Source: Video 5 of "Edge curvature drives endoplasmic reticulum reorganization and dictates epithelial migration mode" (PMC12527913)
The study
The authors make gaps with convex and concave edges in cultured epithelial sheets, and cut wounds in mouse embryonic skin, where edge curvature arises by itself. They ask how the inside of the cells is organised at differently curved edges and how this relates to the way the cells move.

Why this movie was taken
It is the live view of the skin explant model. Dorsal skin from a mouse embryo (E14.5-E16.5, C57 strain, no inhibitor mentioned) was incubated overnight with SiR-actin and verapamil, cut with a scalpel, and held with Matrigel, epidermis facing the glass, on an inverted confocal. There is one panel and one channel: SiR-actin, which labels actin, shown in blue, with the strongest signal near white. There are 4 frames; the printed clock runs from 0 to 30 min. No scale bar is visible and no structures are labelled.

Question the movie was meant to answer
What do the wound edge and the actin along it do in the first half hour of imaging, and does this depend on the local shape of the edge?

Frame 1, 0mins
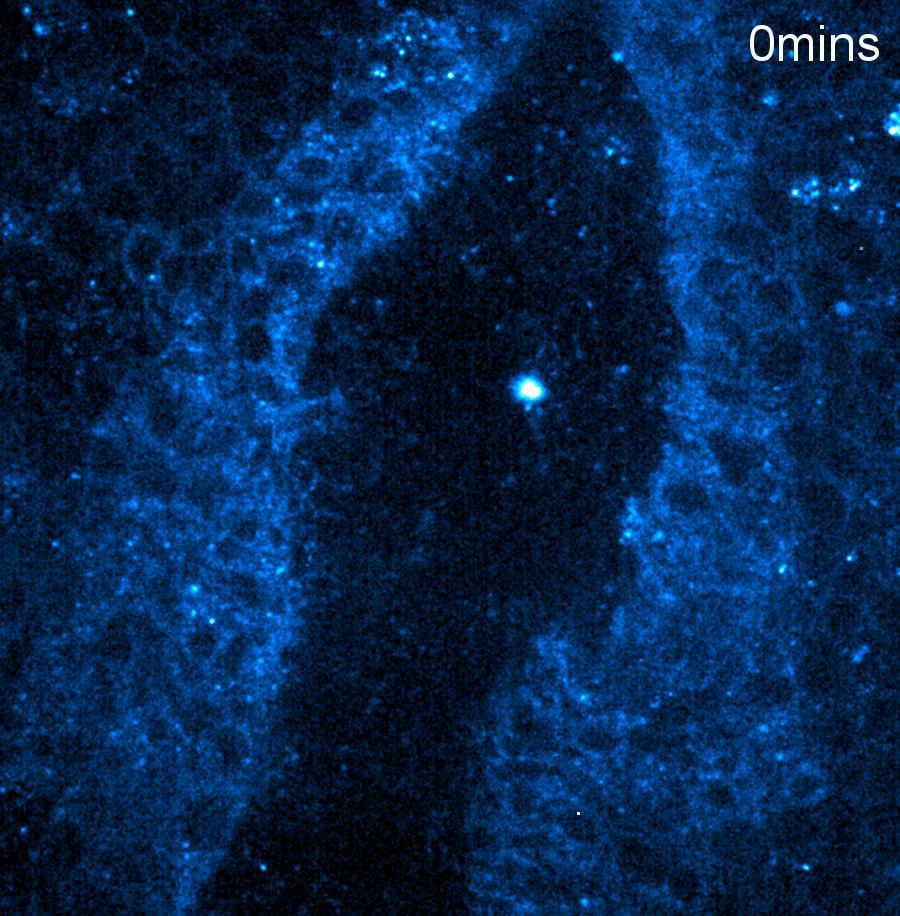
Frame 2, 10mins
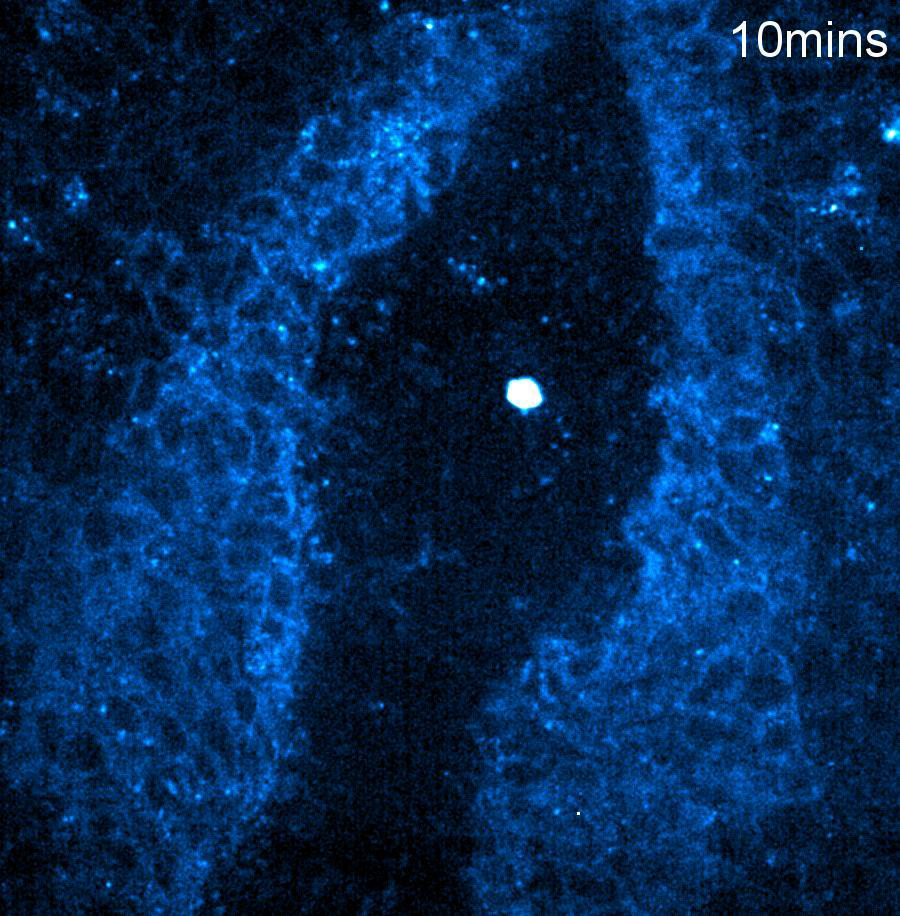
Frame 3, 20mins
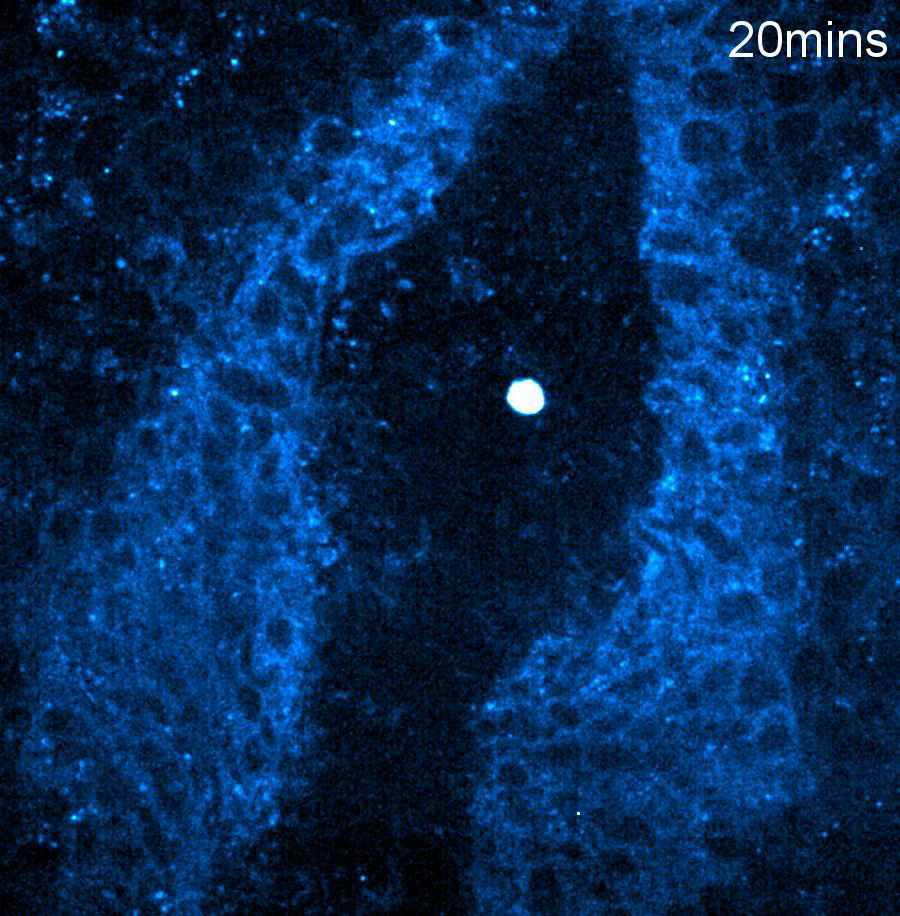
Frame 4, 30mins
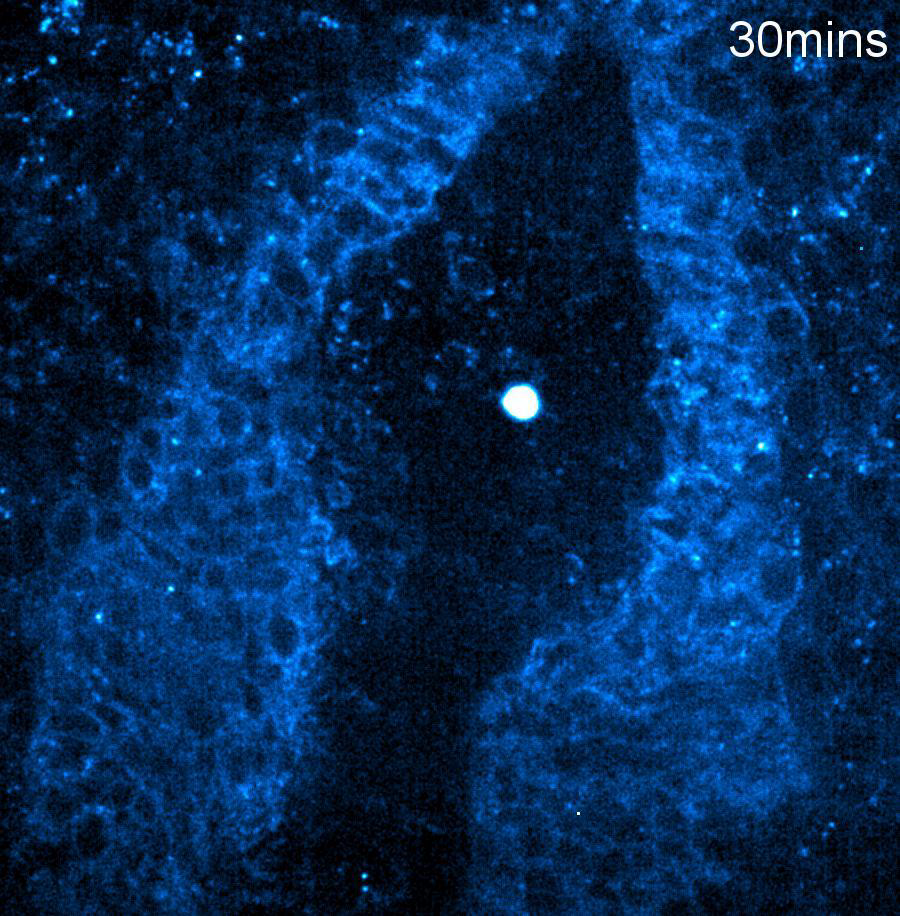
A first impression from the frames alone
Cell outlines perpendicular to the cut become prominent on both sides of the tapering gap. At 0 min the cells here look rounded or poorly resolved. By 30 min several roughly parallel SiR-actin outlines run toward the gap on the oblique margin, and shorter transverse bars appear on the bowed margin facing it. The notes treat the two sides separately; the shared pattern suggests a common change of cell shape. Pulling toward the gap would stretch cells this way, and shortening of the edge would squeeze them along it. Better focus could also reveal elongation that was already there.

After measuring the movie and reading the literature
Walls facing a skin cut come into view
In one piece of mouse embryo skin, cell walls pointing toward a cut look clearer by 30 minutes near the narrow end, but the cells themselves could not be shown to lengthen, and only one short piece of one side (about two cells) moved ahead of the tissue behind it.

Two tests this finding needs are missing or negative. The same cells cannot be followed in 3D, because the movie is one optical plane at four times. Measured in 2D, cell bodies do not become more perpendicular to the cut on the left (3/4, 3/5, 1/3, 2/4 at 0 to 30 min), and on the right there are too few to tell (1/2, 2/2, 3/3, 4/6).

What can be seen is modest. By 30 min several walls pointing toward the gap stand out on the oblique left margin; on the bowed right margin such bars are already present at 10-20 min. Line orientation in the upper gap drifts toward perpendicular on both sides (left 0.05 to -0.22, right 0.15 to -0.18), but bands set beforehand show no significant change, the lower-right margin goes the opposite way, and the whole margin stays neutral.

Did the tissue deform? On the left it did not measurably: when the walls appear, strain is about 1% or less, although a planted 20% squeeze is recovered and even 30% would not create the pattern. The simplest reading is that existing walls came into view, through a small change of depth or of actin signal. That cause is inferred; blur alone does not hide the walls, and the largest focus change came earlier.

On the right, front tissue leads the tissue behind it by at least 3 px in 6 of 14 paired patches after 10 min. All 4 pairs at y 220-270 show it, only 1 of 4 just above and 1 of 6 below, where 2 lag instead; lower margins give 2 of 15, both probable mismatches. This is about two cells' length, picked afterwards. The single front cell that could be followed is already perpendicular at 10 min and measures 46, 42, then 55 px long. Lengthening and sliding of layers remain about equally likely, and no force was tested.

So a common shape change on both sides is not supported. The paper prints the left margin at all four times in Extended Data Fig. 4e but discusses only actin accumulation and protrusions; its inhibitor-treated skin (Fig. 3j) shows ER only, and Fig. 1j shows a front cell lying along the concave edge. The nearest opened work, on fly embryo wounds, measured front cells lengthening about 30%. What is left here is a weak hint of that known behaviour at one spot in one explant. A z-stack with a membrane label would decide.

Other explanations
A. One shared cell-shape change on both sides (the reader's reading). For: S ends negative on both sides. Against: different onset; no deformation and no cell-body change on the left; lead on the right confined to about two cells. 0.08.
B. Change of optical plane explains both sides. For: bright-particle jump, low NCC (~0.4) at 0-10 min, single plane in thick tissue. Against: left walls appear after the main jump; the local right lead continues at 10-30 min in one direction. 0.4 for everything.
C. Edge shortening squeezing cells. Against: left along-edge strain +0.003 and +0.010; right 0.001 and -0.012 after 10 min, -0.030 in the poorly tracked first interval. 0.05.
D. Layers sliding past each other on the right. For: sharp step in movement near x 700-714, a brightness boundary there, and edge-parallel shifts of the front relative to the back up to 7 px. 0.4 for the right.
E. Chance plus choice of region. For: preset bands null, opposite change at lower right, flat whole margin. 0.25 for the orientation pattern.

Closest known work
Nearest opened: PMC3994776 (passages). Drosophila embryo epidermal wounds: several rows stretch toward the wound, dorsal-ventral front cells lengthen about 30%, measured in at least 12 cells per row from three wounds. Same: front cells possibly lengthening toward a wound in embryonic epidermis. Different: fly, one-layer tissue, segmented cells. Left as new here: only a hint of the same in live mouse skin, on about two cells' length of one margin.
PMC8126771 (passages): mouse hindbrain neuropore, purse string plus crawling; developmental gap; no stretch of rim cells in the passages read.
PMC4309897 (passages): keratinocyte purse-string forces over gaps.
PMC9508246 (passages): actin cables in mouse fetal skin wounds; no cell elongation found.
PMC7591531 (not opened, abstract opening): cells at an advancing front elongate substantially.
PMC12527913: source, opened.

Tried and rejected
My own earlier claim that the whole right front row stretches: narrowed to 4 of 4 pairs at y 220-270 (6 of 14 overall). My claim that both lower margins move as blocks: the lower left agrees in band medians in 3 of 3 intervals, the lower right in only 1 of 3 clearly (-5/-5; -4/-7 at 20 min; too few tiles at 10 min).
Fine ridge detector: dropped, planted bars barely detected. Wall counts: 5-6 at 0 min, 6-7 at 30 min; contrast at 60-75 px depth rose (30-39 to 53-54), so clearer rather than clearly more numerous. Cell-body ellipses: too few; an added 30% stretch gives the expected sign but on only 1-3 cells. First frame mask leaked, remade. Bleaching, saturation (under 0.6%) and whole-field drift rejected. First-interval tracking (NCC ~0.5) not relied on.

